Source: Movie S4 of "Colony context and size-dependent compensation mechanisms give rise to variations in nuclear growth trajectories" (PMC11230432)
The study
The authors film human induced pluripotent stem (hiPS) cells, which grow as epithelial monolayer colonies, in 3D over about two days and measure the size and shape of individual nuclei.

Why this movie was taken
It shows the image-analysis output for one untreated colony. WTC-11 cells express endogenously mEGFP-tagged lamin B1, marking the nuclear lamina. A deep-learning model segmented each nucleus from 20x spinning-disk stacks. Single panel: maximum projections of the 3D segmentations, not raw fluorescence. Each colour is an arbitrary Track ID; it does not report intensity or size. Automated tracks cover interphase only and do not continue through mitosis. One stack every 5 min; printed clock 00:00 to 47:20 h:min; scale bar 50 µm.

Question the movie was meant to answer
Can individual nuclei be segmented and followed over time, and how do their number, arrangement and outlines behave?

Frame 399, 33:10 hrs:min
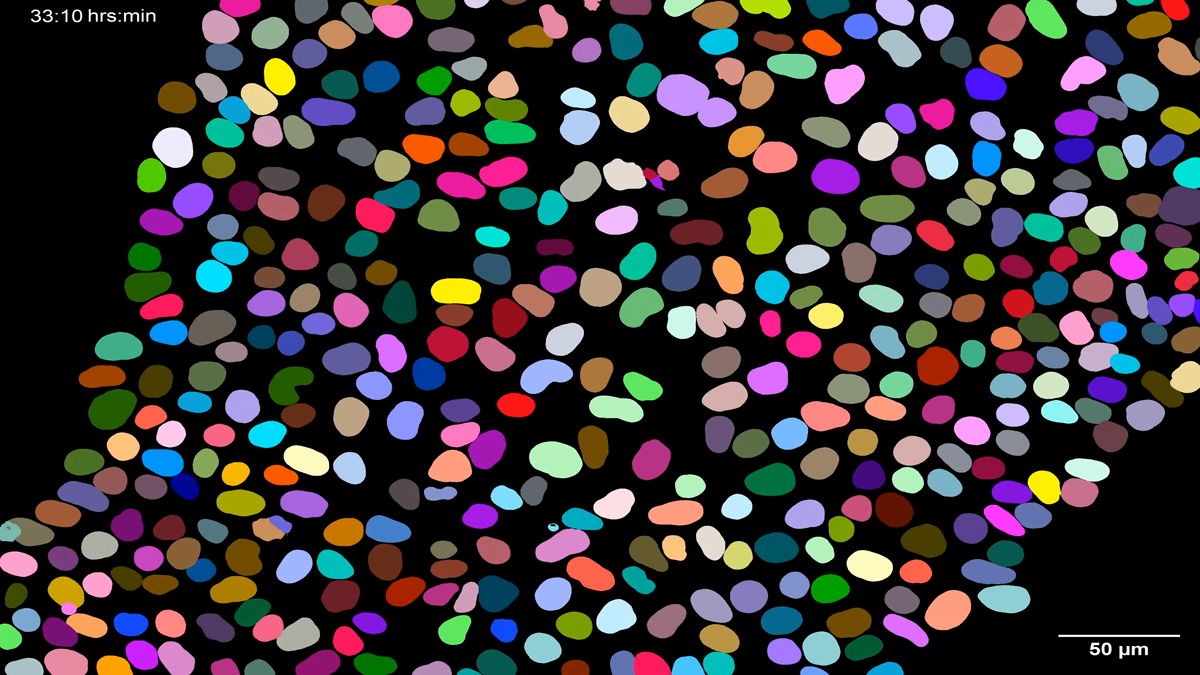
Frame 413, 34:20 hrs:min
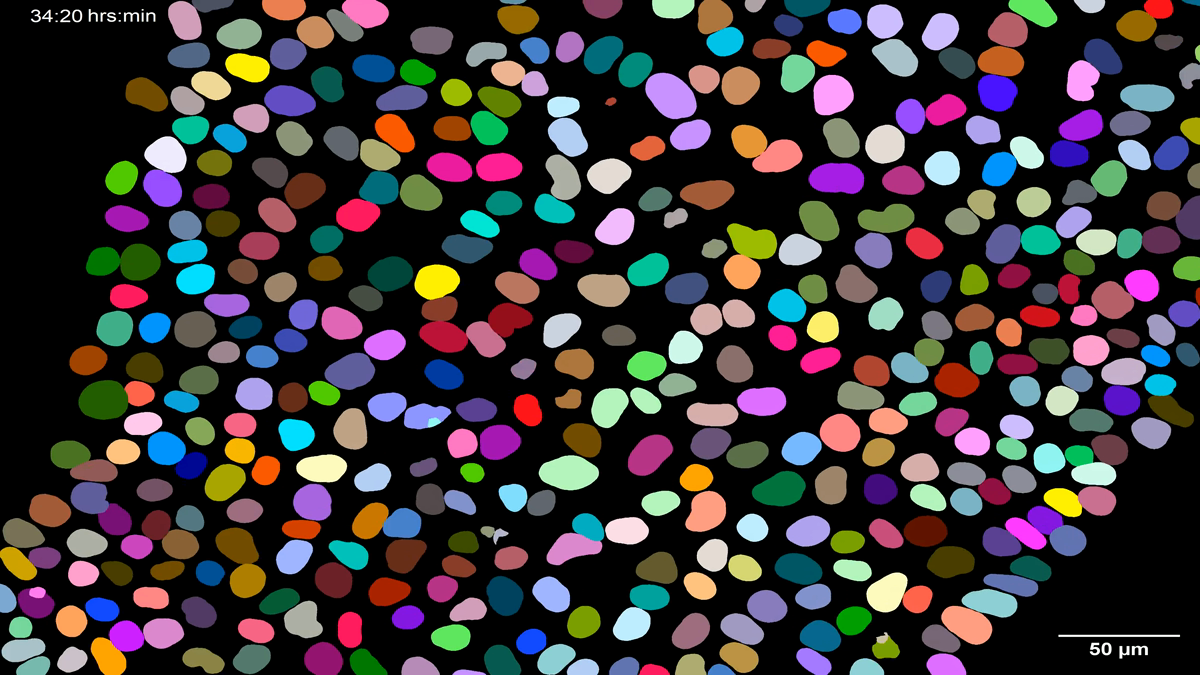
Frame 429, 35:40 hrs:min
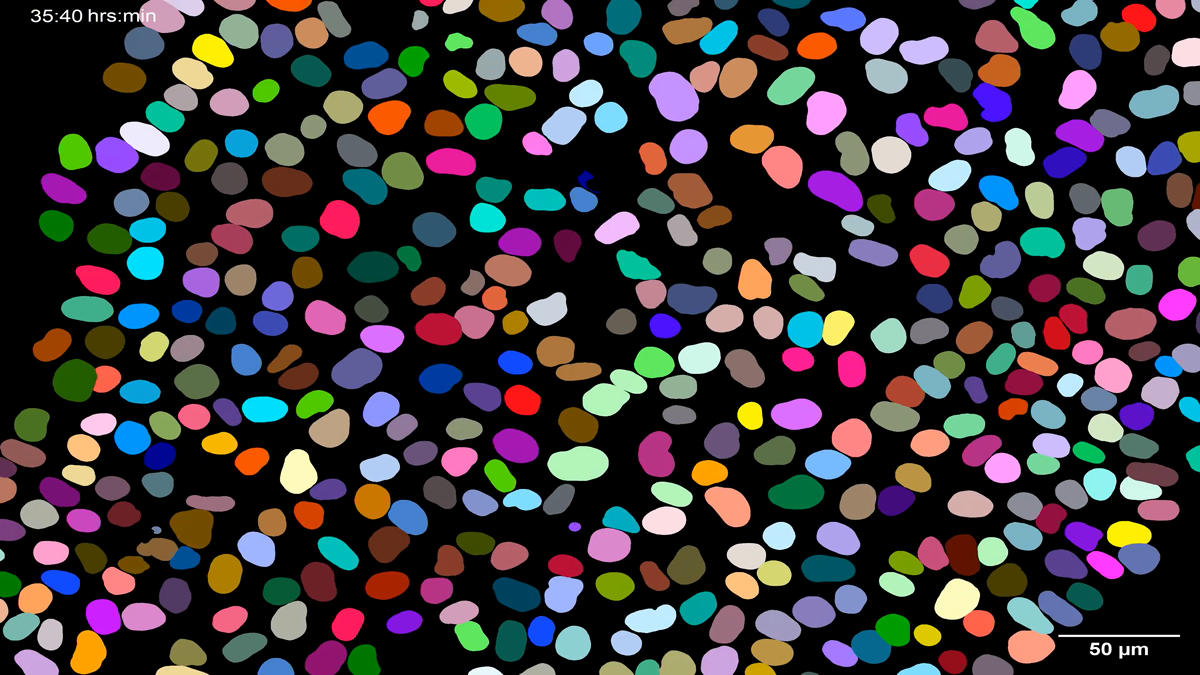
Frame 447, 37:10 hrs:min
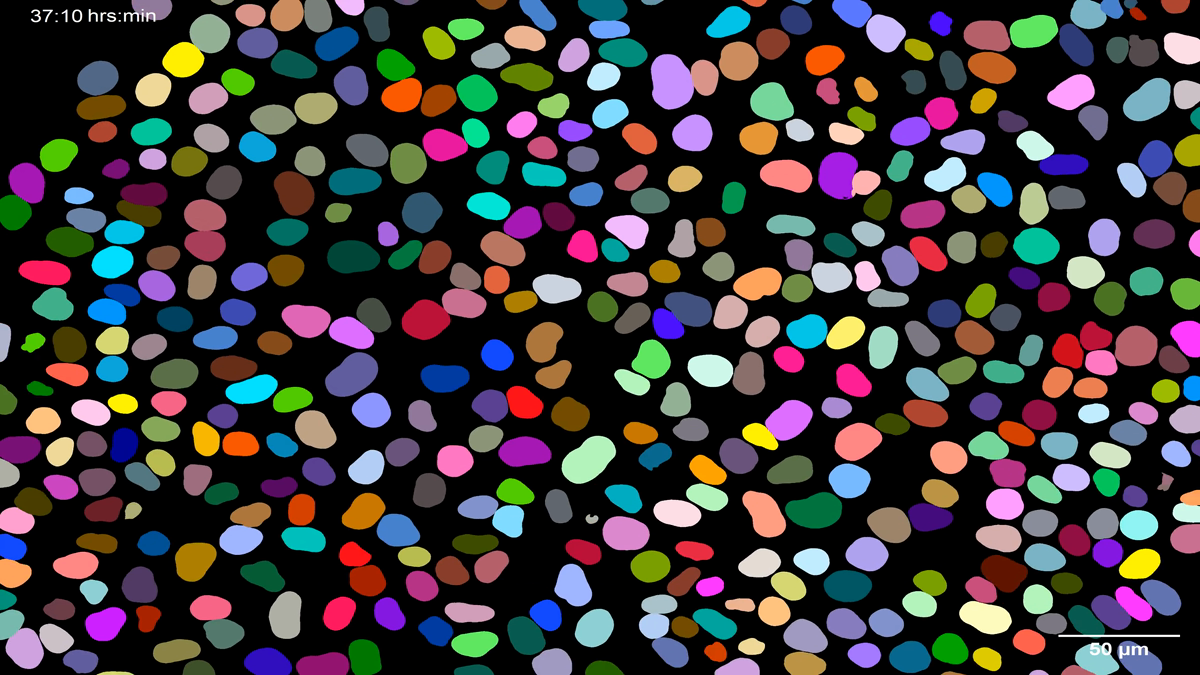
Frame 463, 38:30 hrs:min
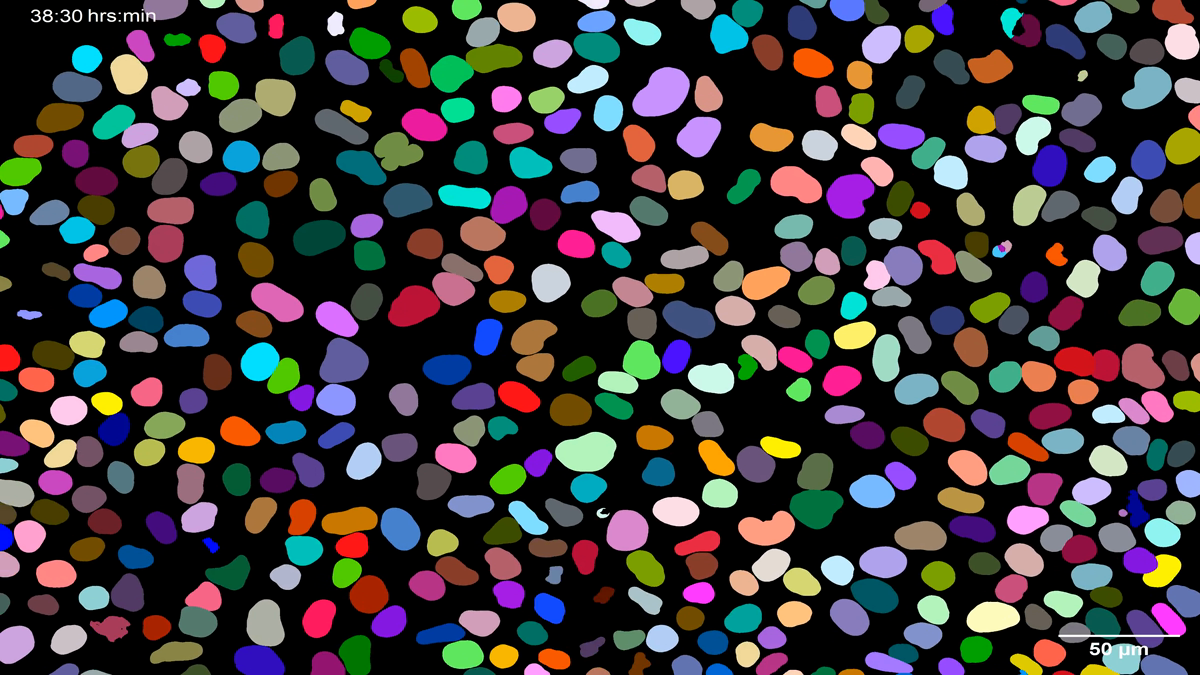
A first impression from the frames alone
A tiny lamin-positive body stays beside the same two nuclei for about 14 h and changes from ragged ring to smooth bean. Seen: a speck about 6 µm across recurs at this tissue position in most sampled frames from 33:10 to 47:20, under changing track IDs. It is crescent, ring or ragged up to about 38:30, then mostly a smooth compact oval from 40:10. It stays close to two nuclei that were small and about 12 µm apart at 32:10, so they are possible sisters. From 45:55 a second tiny body overlaps one of the two. Established: missegregated chromosomes can form micronuclei that carry lamina; condensed apoptotic fragments are also lamin-bright. Inference: this may be a micronucleus left by one division and kept for most of a cell cycle. The early ring and crescent shapes fit an apoptotic remnant, possibly engulfed by a neighbour, equally well. The last note saw a tiny body at the end but not its long history.

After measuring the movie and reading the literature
A probable micronucleus beside one slow-cycling nucleus
In one cell, a small, dim, lamin-ringed body that is probably a micronucleus stays for about 14 hours beside a nucleus that enlarges for 30 hours without dividing, but other unusually long-lived nuclei do not carry such bodies, so nothing shows that it caused the delay.

What cannot be tested comes first. There is no DNA dye, membrane marker or z-information, so neither 'micronucleus' nor 'same cell' is proved, and one cell cannot show cause. The one group test that could be run came out against a general link: 0 of 10 long-lived nuclei in a second colony carried a persistent small body.

The first reader noticed a speck that stays in one part of the sheet from 33:10 to 47:20 and proposed a micronucleus left by the division that made two nearby nuclei. The paper's raw Movie S1 shows the same colony, which Figs 1 and 3 identify as the Small one.

The body is real. In raw lamin B1 it is one dim, round, often ringed object to the end. Its change from ragged ring to bean is mostly better segmentation as it grows from about 4.9 to 6.3 um. From 30:00 its bright-field texture is close to ordinary cytoplasm, while visible debris gives more than twice that; earlier values are less clear-cut. I favour a micronucleus, with debris taken up by a cell as the main rival.

The proposed parents are wrong: the two small nuclei come from different mothers. A similar body already sits at a third, orchid-coloured nucleus before either division. After 32:25 the body moves best with that nucleus (0.66 and 0.64). But haze hides it for about half an hour near 31:30, earlier co-motion is weak (0.32 and 0.42), and an unconstrained tracker lost it going backward. About 14 h is seen; 25 h or more is inferred.

The orchid nucleus forms near 17:10 and is followed to the end, 30.2 h, without dividing, against a median of 15.2 h. Its projected area reaches 296 um2; the field median is 118 um2.

Does such a body go with long interphase? In this colony the orchid nucleus scored highest of 275, yet only 2 of 20 long-lived nuclei passed the control 95th percentile, and the second was unconvincing by eye. In the second colony none of 10 did, while some nuclei of normal duration had persistent small bodies, scoring up to 80. The pairing in the orchid cell may be coincidence.

The paper reports and excludes nuclei with ~22-37 h growth; my word searches found no mention of micronuclei. Persistent micronuclei with delayed or arrested cells are known in HeLa. What remains is one probable example in untreated stem cells. The decisive check is the raw z-stack with DNA and membrane dyes.

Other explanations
1. Micronucleus made by the teal or grey mother's mitosis (about 15%; included in the 70%). For: it emerges beside teal as haze clears, frames 384-385; teal also shares its y-motion (0.68). Against: a like body is at orchid's edge before those mitoses and none remains at that site afterwards; teal later lies up to 24 um away.
2. Apoptotic fragment or engulfed debris (about 22%). For: dying cells and dark debris nearby from frame 429; in the second colony, persistent small lamin-positive bodies sit beside normal-duration nuclei, several looking like debris by eye. Against: dim, smooth, ringed, slightly growing, near-normal bright-field; known debris here is bright, ragged, refractile. A swelling phagocytosed body is not excluded.
3. Bleb or bud still tied to orchid (about 5%): dark space separates them in many frames, but a thin link or another z-plane cannot be judged.
4. Separate pieces passing or segmentation noise (about 3% for frames 399-568): the raw series is near-continuous. For frames before 378 a different earlier body remains possible (about 30%).

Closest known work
PMC7502055 (opened, passages), nearest: HeLa H2B-GFP imaged up to 96 h; most micronuclei persist through the cell cycle, and micronucleated cells, untreated ones included, are delayed, arrest or die more often. Same: a persistent micronucleus and a slow or halted cycle. Differs: HeLa, DNA marker, mostly drug-treated. Left as new: only one untreated hiPS example seen by lamin B1, without DNA proof.
PMC11230432 (source, opened): long-growth outlier nuclei, no micronuclei mentioned.
Abstracts only: PMC9968706 (micronucleus persistence with other agents), PMC8605325 (micronucleus size versus lamin B1), PMC3206950 (interphase budding, lamin B1 positive and negative micronuclei), PMC4683860 and PMC3108948 (missegregation or micronuclei in pluripotent cells).
Four searches only.

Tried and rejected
Registration at equal x/y scale failed until the squash was recognised. Grey and teal as sisters: rejected. Low-contrast links at 214-238 not trusted. Long-lived nuclei as a micronucleated class: weak in this colony, absent in the second. The detector has limits: it ignores bodies within 3 px of a nucleus and also scores debris, so 0/10 does not prove absence; it does find orchid (83), the known positive. The eye check was not blinded.

